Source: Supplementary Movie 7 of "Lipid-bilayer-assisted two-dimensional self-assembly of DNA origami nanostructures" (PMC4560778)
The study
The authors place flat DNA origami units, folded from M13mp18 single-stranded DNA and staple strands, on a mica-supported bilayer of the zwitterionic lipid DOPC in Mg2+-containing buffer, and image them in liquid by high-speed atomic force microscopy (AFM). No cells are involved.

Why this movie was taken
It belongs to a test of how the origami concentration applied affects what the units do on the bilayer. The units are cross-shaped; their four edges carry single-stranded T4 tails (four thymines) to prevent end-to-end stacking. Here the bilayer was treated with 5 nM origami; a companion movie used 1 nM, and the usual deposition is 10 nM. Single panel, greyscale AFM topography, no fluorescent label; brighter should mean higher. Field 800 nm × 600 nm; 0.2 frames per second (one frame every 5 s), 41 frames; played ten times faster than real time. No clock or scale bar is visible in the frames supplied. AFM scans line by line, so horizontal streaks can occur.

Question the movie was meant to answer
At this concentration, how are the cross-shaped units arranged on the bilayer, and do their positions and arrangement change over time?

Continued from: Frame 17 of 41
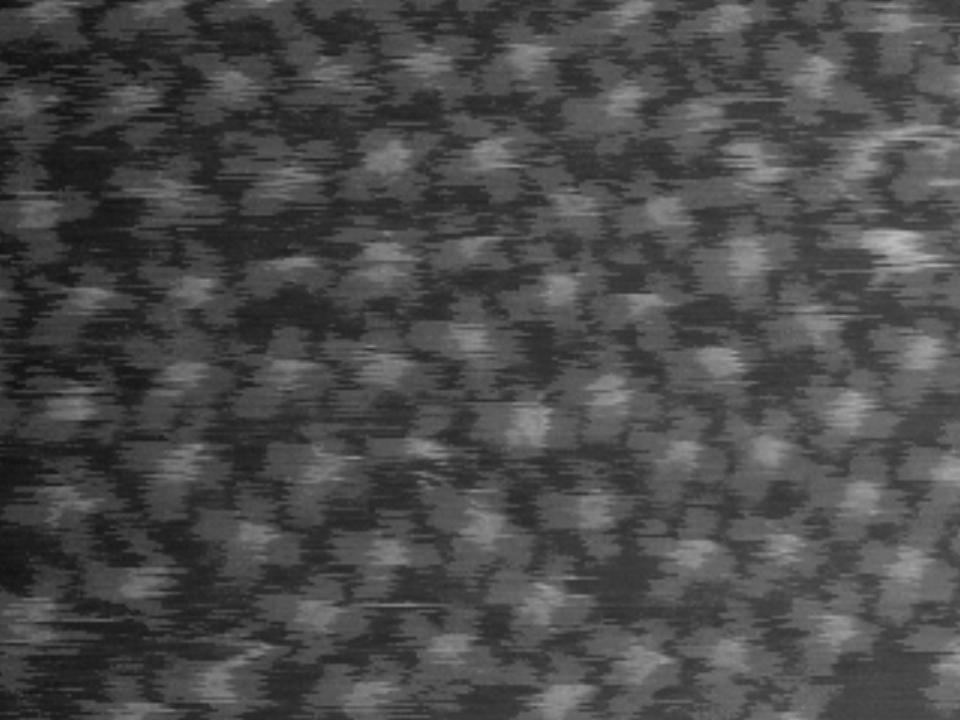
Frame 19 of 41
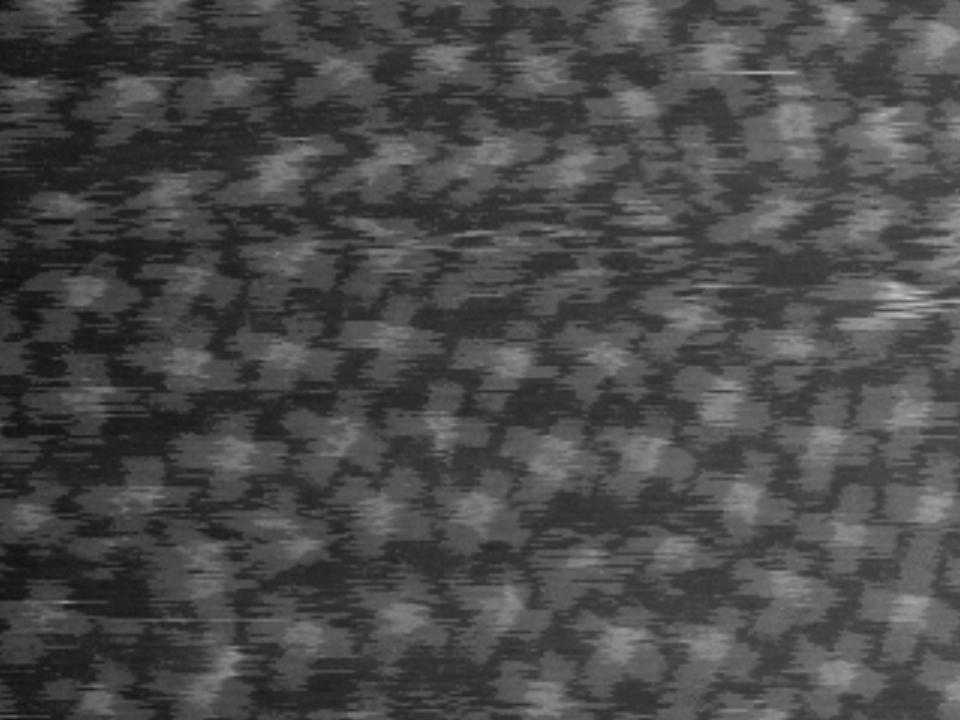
The crosses pass through a brief rearrangement confined to one side, then some are caged again. In the first 5 s the left of the layer hardly moves, a typical shift being about 9 nm, while the nearest matches at lower right slide downward by about 20–35 nm; uniform drift cannot do both. Over the next 5 s several lower-right crosses stay within about 15 nm, two of them within about 5 nm, although a nearby one still shifts roughly 35 nm. Close to the right edge, two crosses now lie arm to arm about 90 nm apart and keep that contact for at least 5 s, through close neighbours or weak arm contact despite the T4 tails.

Near the centre, a cross leaves its site at 5 s and exposes bilayer about 110 nm wide. By 10 s, crosses around this opening have narrowed it and another lies below. The recognisable cross with the trailing point, just beside it, stays within about 30 nm. Probably a fluctuation lets some units escape while others remain confined; coverage shows no clear net gain.

Farther up, four crosses now form a row 70–100 nm apart above a smeared, apparently mobile band. The curved raised feature is gone, but the tall streaked object persists near the right edge, still fitting a loosely held or tip-disturbed object.

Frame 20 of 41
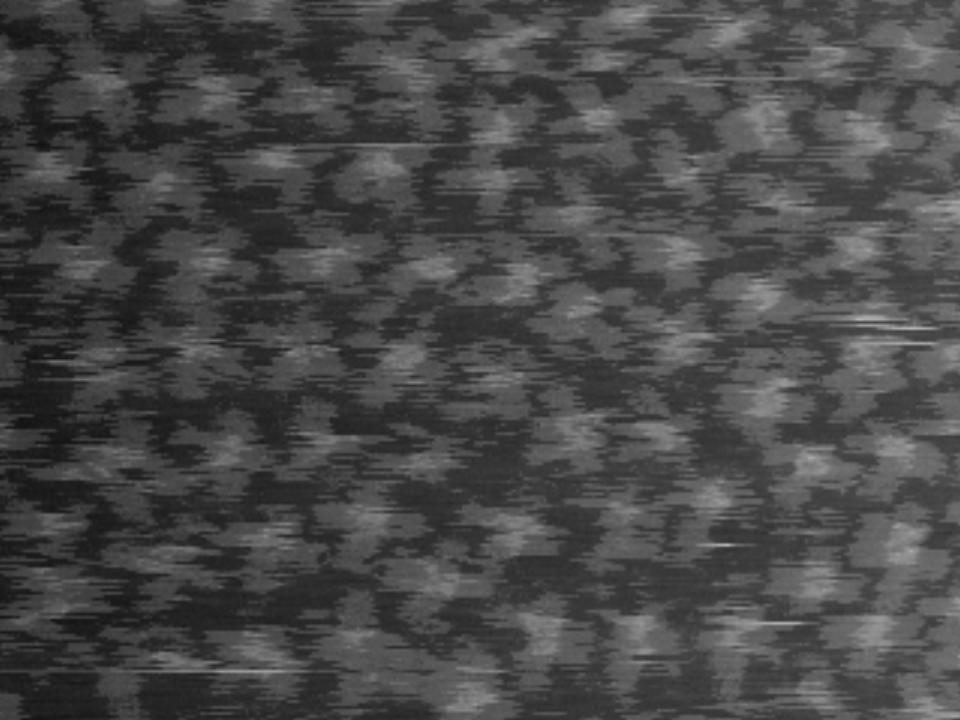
The crosses break out of their cages across the layer, not only at lower right: the typical shift rises to about 26 nm and only about one in seven stays within 15 nm. At lower right, units that had held within about 15 nm now move 20–50 nm in different directions. By nearest match, one shifts about 30 nm rightward while its neighbour below goes about 25 nm leftward, so drift of the whole layer cannot explain it. Beside them, the two crosses lying arm to arm slide the same way together, each by about 35–40 nm, and stay joined, so their association outlasts the cage around them. Bare bilayer opens nearby. Probably free space passed between neighbours and unlocked the group, though exchange of units remains possible.

Higher up, the smeared, mobile band resolves into an uneven row of discrete crosses, about 70–105 nm apart over most of its length. In the row of four above it, the left pair stays within about 20 nm while the right end sags by roughly 35 nm. Rows therefore bend and re-form without a lasting lattice or clear net gain in units.

The tall feature near the right edge shrinks to thin streaks, still fitting a loosely held object.

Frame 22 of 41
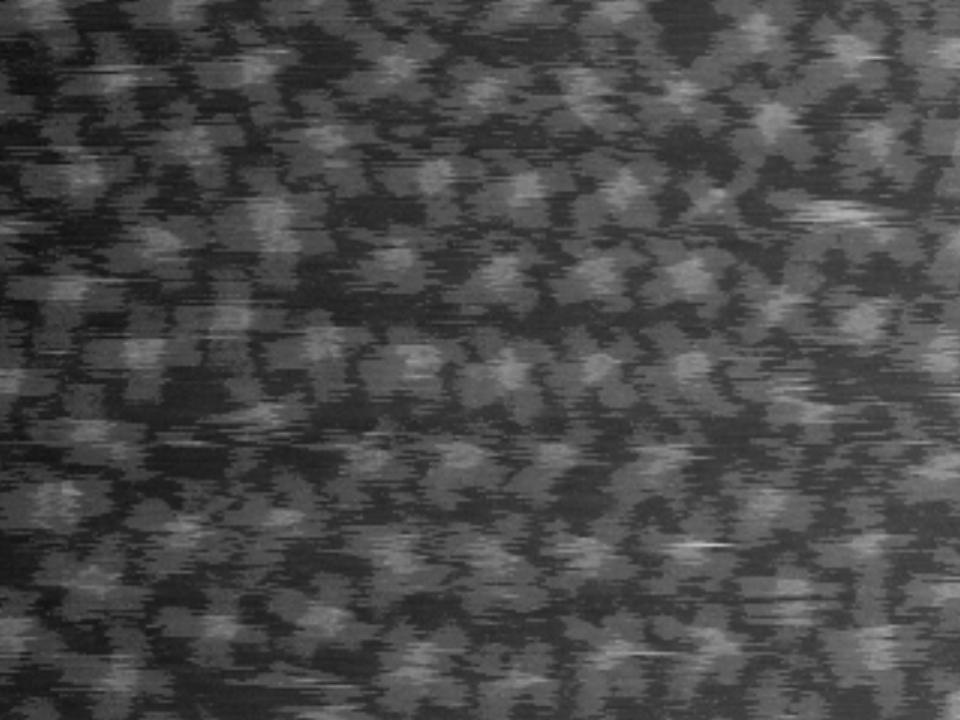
The crosses stack into the longest rows so far, showing that a fluctuating crowd at this density can order well beyond a single row. After 5 s, rows of about five crosses, roughly 80 nm apart, run across the upper part, with smeared, elongated units beneath them and bare bilayer about 110 nm wide near the centre. By 10 s that gap is filled, and five or six rows of about four crosses are stacked around and below the centre, about 75–85 nm apart along and between rows.

The rows are regular, but their registry is not: two neighbouring central rows line up in columns, as in square packing, while the row below them is offset by nearly half a spacing. Square-like and staggered packing therefore coexist in one domain, probably because rows can slide past one another at little cost. The clearest four-armed units lie in the middle rows, probably because neighbours on all sides cage them. To the left, more upright crosses are staggered too. The rows run along the scan lines, so the tip may help to align them. With no clear net gain, redistribution still fits best.

The tall streak now lies about 90 nm higher near the right edge, if it is the same loose object.

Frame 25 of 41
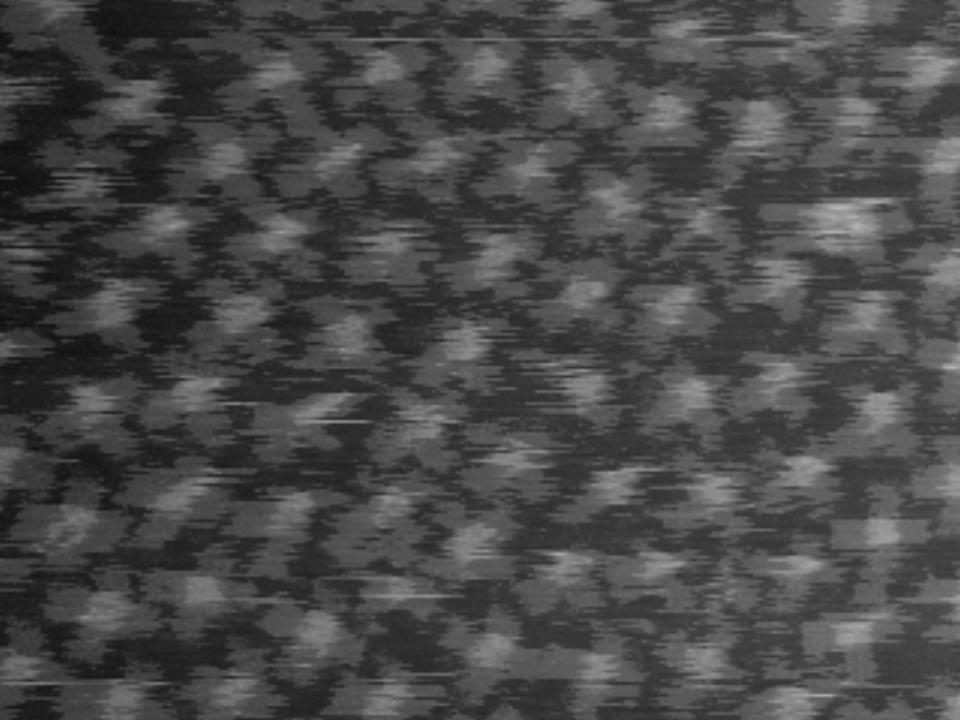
The crosses first hold their rows, then tilt and slide them, and staggered packing comes to dominate. In the first 5 s the layer is quiet: the typical cross shifts about 11 nm, and nearly three-quarters stay within 15 nm. Already at that point two rows in the upper left are offset by about half a spacing, while the central stack keeps its mixed registry and bare bilayer opens beside its upper right. By 10 s that opening is filled, and rows of five or more tilt down to the right. By 15 s three or four rows across the upper left are staggered by about half a spacing, with neighbours about 80–95 nm apart, while rows to the right bend downward.

Scanner drift is unlikely to have skewed the pattern, because the tall object near the right edge stays within about 30 nm throughout. Probably rows slide over one another until arms nest between neighbours, relieving crowding without unit gain.

At lower right, the two upright crosses keep facing arms in apparent contact throughout, though their alignment tilts slightly. Caging or weak arm contact could hold them despite the T4 tails.

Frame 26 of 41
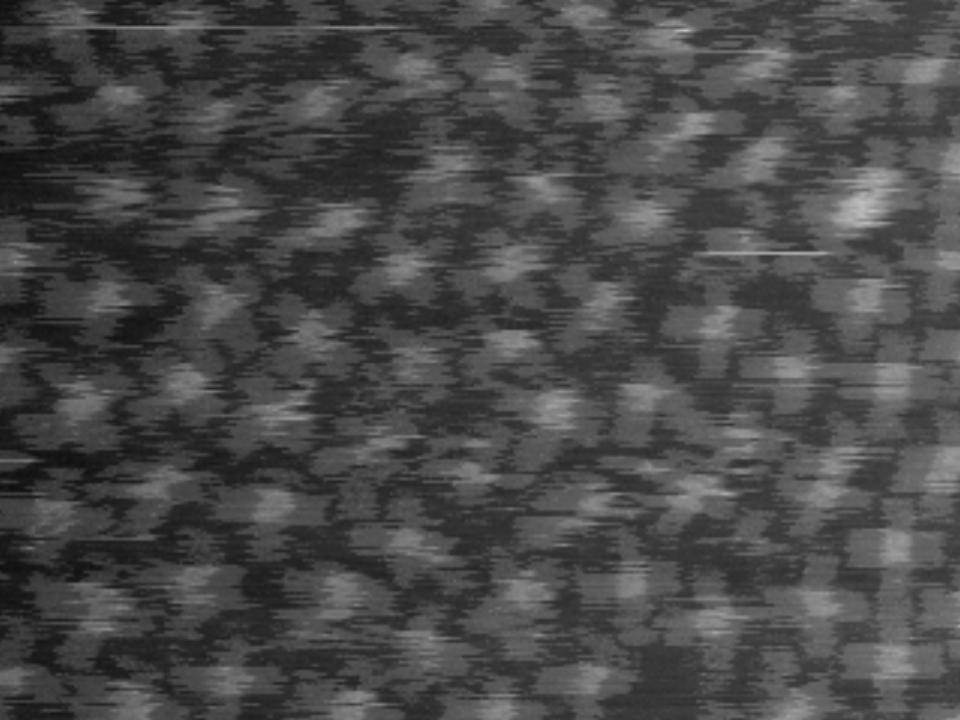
The crosses slip back from staggered packing toward a square-like one within 5 s, so neither arrangement is locked in. In the left third, where successive rows were offset by about half a spacing, roughly four rows of three now stack nearly in columns, 75–100 nm apart. The lowest of these rows stays mostly within 30 nm, whereas those above are rearranged, so relative sliding fits better than uniform drift. At half a spacing, I cannot tell which way they slid. A strip of bilayer opens along the patch's upper right edge, where rows no longer join those farther right, probably because slip opens space at domain borders.

At lower right, several crosses now show clear upright arms, suggesting that neighbours briefly limit their rotation. The facing pair there persists and swings into line, even though its lower member moves about 40 nm and its spacing rises from about 87 to 96 nm. That favours a compliant association or caging over a rigid bond.

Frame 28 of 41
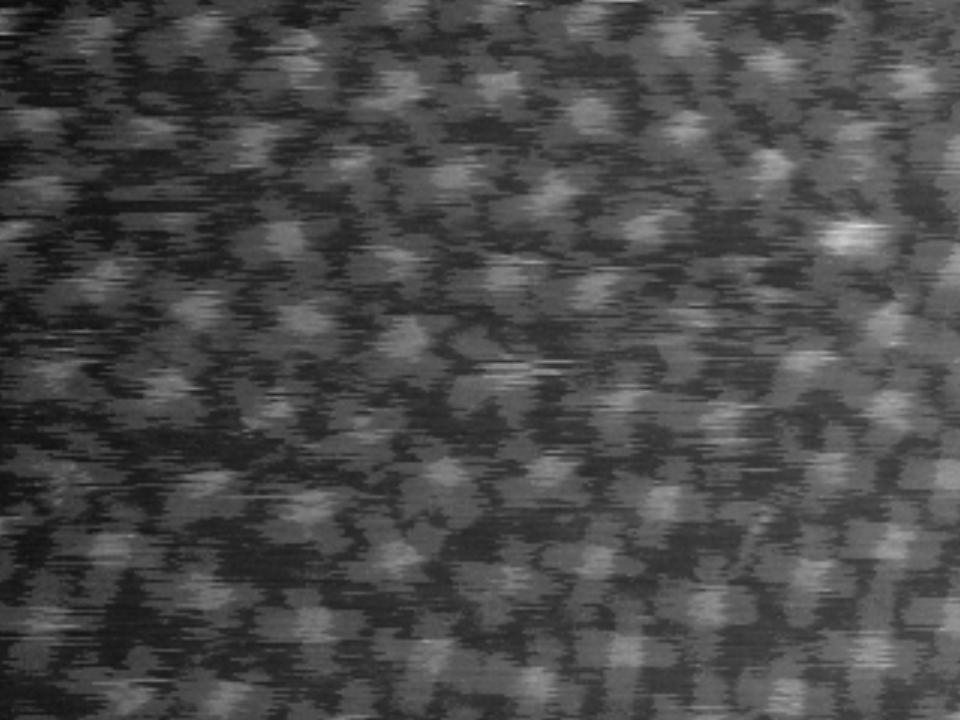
The crosses settle into a quieter state: a rearrangement in the first 5 s is followed by widespread caging. Left of centre, nearest matches first shift about 15–40 nm, mostly leftward, while most clear crosses at lower right move 10 nm or less, so relative motion persists beyond any drift. Over the next 5 s the typical cross shifts only about 11 nm, and every cross has a match within 50 nm.

The packing that becomes caged is mostly staggered. Two central rows still align nearly in columns, but the rows above and below them are offset by about a third to half a spacing, and around the middle about a dozen crosses now sit among six neighbours rather than in a square. Crosses have refilled the earlier opening above this patch. Probably offsetting lets arms nest and so confines the units better, without net gain.

Caging still fails locally. At upper left, a cross breaks into faint streaks beside bare bilayer, consistent with rapid motion or tip disturbance. The facing pair at lower right persists, its spacing fluctuating around 93–97 nm, again favouring a compliant contact or caging over a rigid bond.

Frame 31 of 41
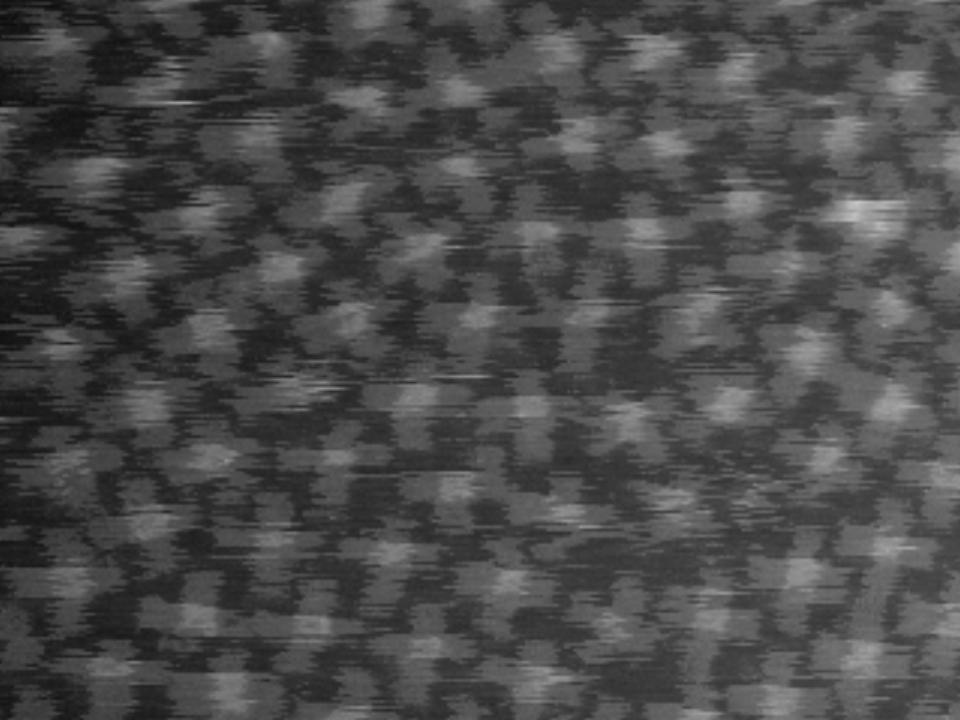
The crosses lose their calm left of and below the centre, then repack there in a new geometry, while those at lower right stay caged. After 5 s, many units left of and below the centre are smeared or streaked, consistent with faster motion or tip disturbance. By 10–15 s several rows stand offset by half a spacing, with crosses about 90–115 nm apart within a row and only about 70–80 nm from their diagonal neighbours. That is close to a square packing set on its corner, and about a dozen linked crosses share it, the largest square-like patch so far. Several upright arms point into the spaces between neighbours, which probably lets this geometry fit. Staggered rows and square packing are therefore partly the same arrangement seen along different directions.

In the last step most nearest matches there move only about 10–30 nm, so small slides probably close the gaps and restore caging. At lower right typical shifts are only about 5–10 nm throughout; the facing pair keeps its spacing near 90–97 nm, while a wider strip of bilayer opens to its left, beyond the adjoining crosses. This contrast rules out uniform drift. The streaked upper-left site is reoccupied, without obvious net gain.

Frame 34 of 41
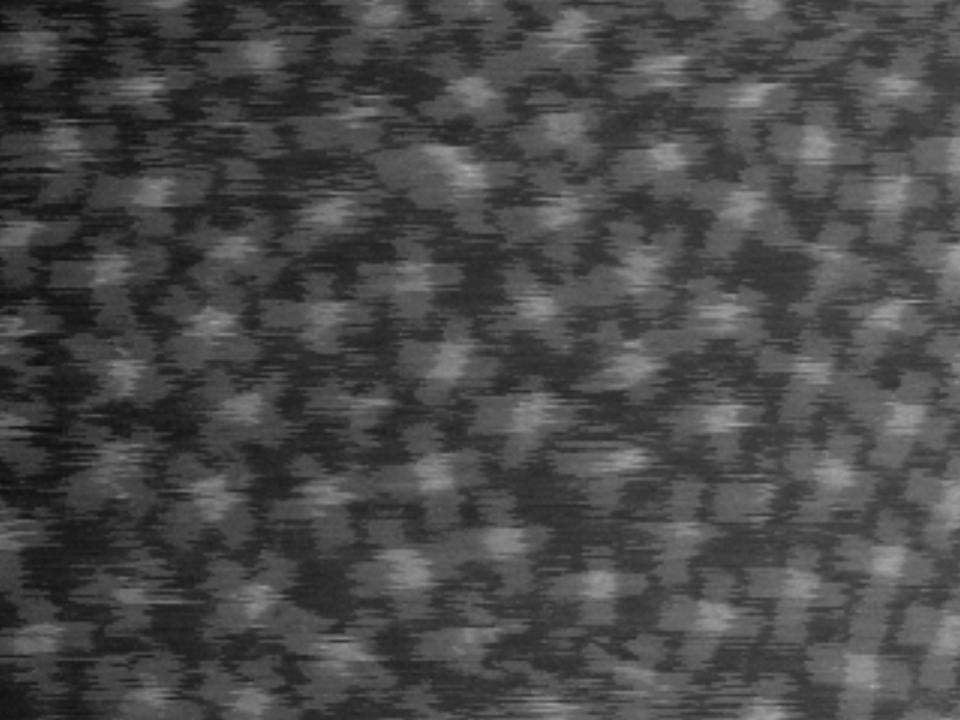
The crosses lose their packing left of centre while a staggered domain assembles at the right, so order moves across the layer rather than simply vanishing. After 5 s the rows left of centre loosen, with bare bilayer between units, although the typical shift is still only about 13 nm. At 10 s several four-armed crosses there crowd to about 75–90 nm, their arms fitting around one another, beside smeared neighbours. By 15 s this knot has opened, and gaps lie right of, below and left of the centre. Toward the upper right, over the last 5–10 s, crosses line up in short upright files about 85–95 nm apart, each file offset from the next by about half a spacing. Probably free space given up in one place is taken up in another, as no net gain of units is obvious.

At lower right, the facing pair persists, about 90–98 nm apart, and the cross just to its left ends within about 10 nm of where it began. This contrast again argues against whole-layer drift and favours caging or weak contact.

The tall object near the right edge streaks, then is no longer distinct; a four-armed cross lies there. Another raised patch appears above and left of centre; overlapping crosses or loose material could produce it.

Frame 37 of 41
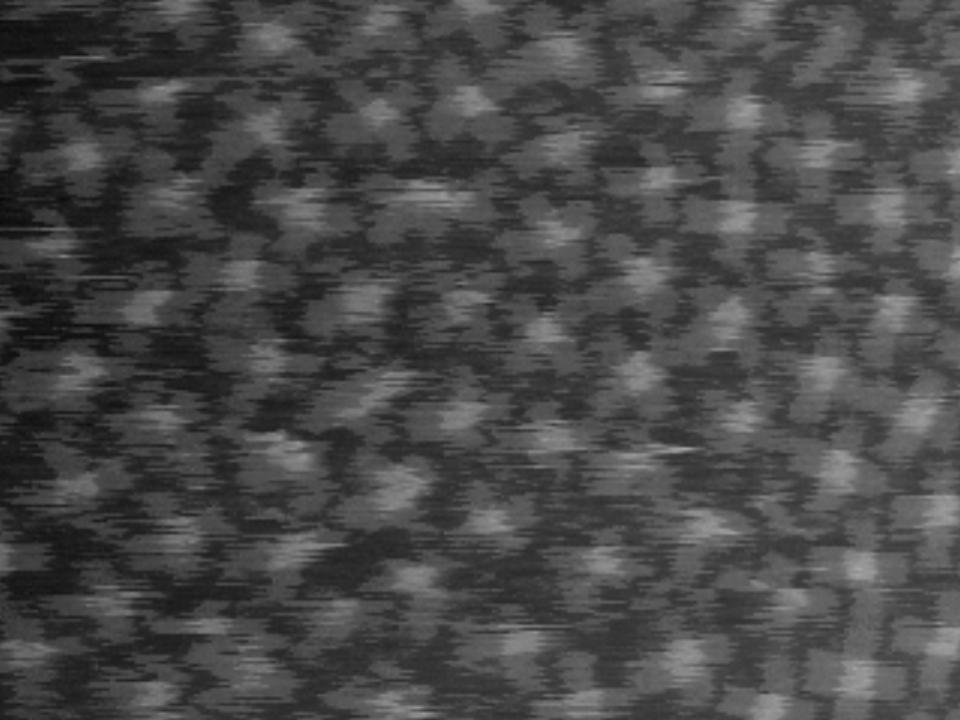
The crosses at the right lock into a staggered domain that holds its sites, the most persistent order so far, while the left keeps repacking. Of roughly 62 crosses, about 43 can be linked from scan to scan through all 15 s near the same site: most of those at the right and only about half at the left. At the right they stand in upright files about 85–95 nm apart, neighbouring files about 70 nm away and offset by half a spacing. In two of the scans about 18 linked crosses share this packing. Probably arms nested between neighbours on all sides make it hard for any unit to leave.

Caging limits sliding more than rotation: two domain members turn upright and face arm to arm about 90 nm apart at 5 s, lose that alignment at 10 s and regain it at 15 s.

Left of centre, units smear at 5 s. At 10 s clear upright crosses nest about 70 nm apart, and three neighbours then stay within about 15 nm. Just below them, streaked units and bare bilayer refill in the last step, with no obvious net gain.

The lower-right pair swings back into line, its spacing staying near 91–95 nm. The raised patch lasts the full 15 s but becomes lower and streaked, consistent with overlapping crosses slipping apart or tip disturbance.

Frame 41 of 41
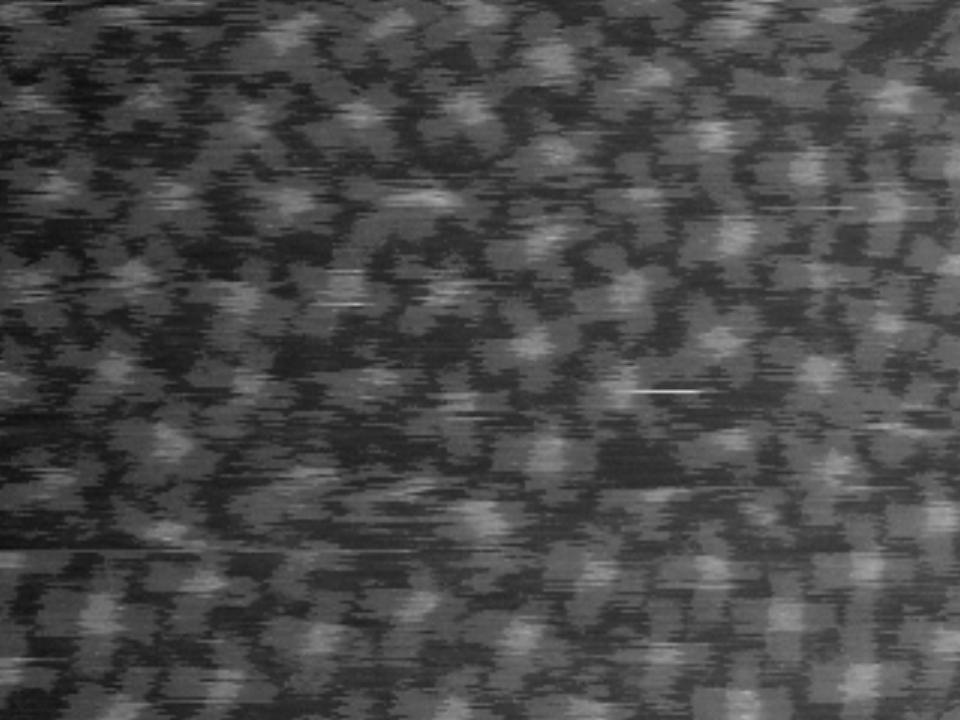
The crosses end more confined than they began. The typical unit now shifts about 10 nm between scans, against roughly 20 nm over the first 100 s, although the number in view is unchanged. Through these 20 s about two-thirds link from scan to scan near one site: almost all at the centre and right (33 of 36), but only 10 of 27 at the left. The staggered files at the right have held since 165 s; from then to the end 33 of 62 crosses keep their places, where no more than four did in any equal stretch begun in the first 90 s. Streaking is no rarer, so the slowing is not simply cleaner imaging. Probably the crowd has annealed into a nested packing, though stronger adhesion or gentler tip forces could contribute.

Motion continues. Left of centre, streaked units resolve into discrete crosses by 10–15 s, then a band smears again. In the final step some right-hand files shift and tilt, and right of centre a cross vacates its site while its left neighbour stays within about 10–15 nm. At lower right, several upright crosses point arms into the spaces between neighbours, and the facing pair stays 91–96 nm apart while it tilts and realigns. The raised patch persists nearly in place, so my suggestion that it was slipping apart looks weaker.

At 5 nM, then, early order is local and reversible, but a staggered domain becomes long-lived without spreading through the whole layer.

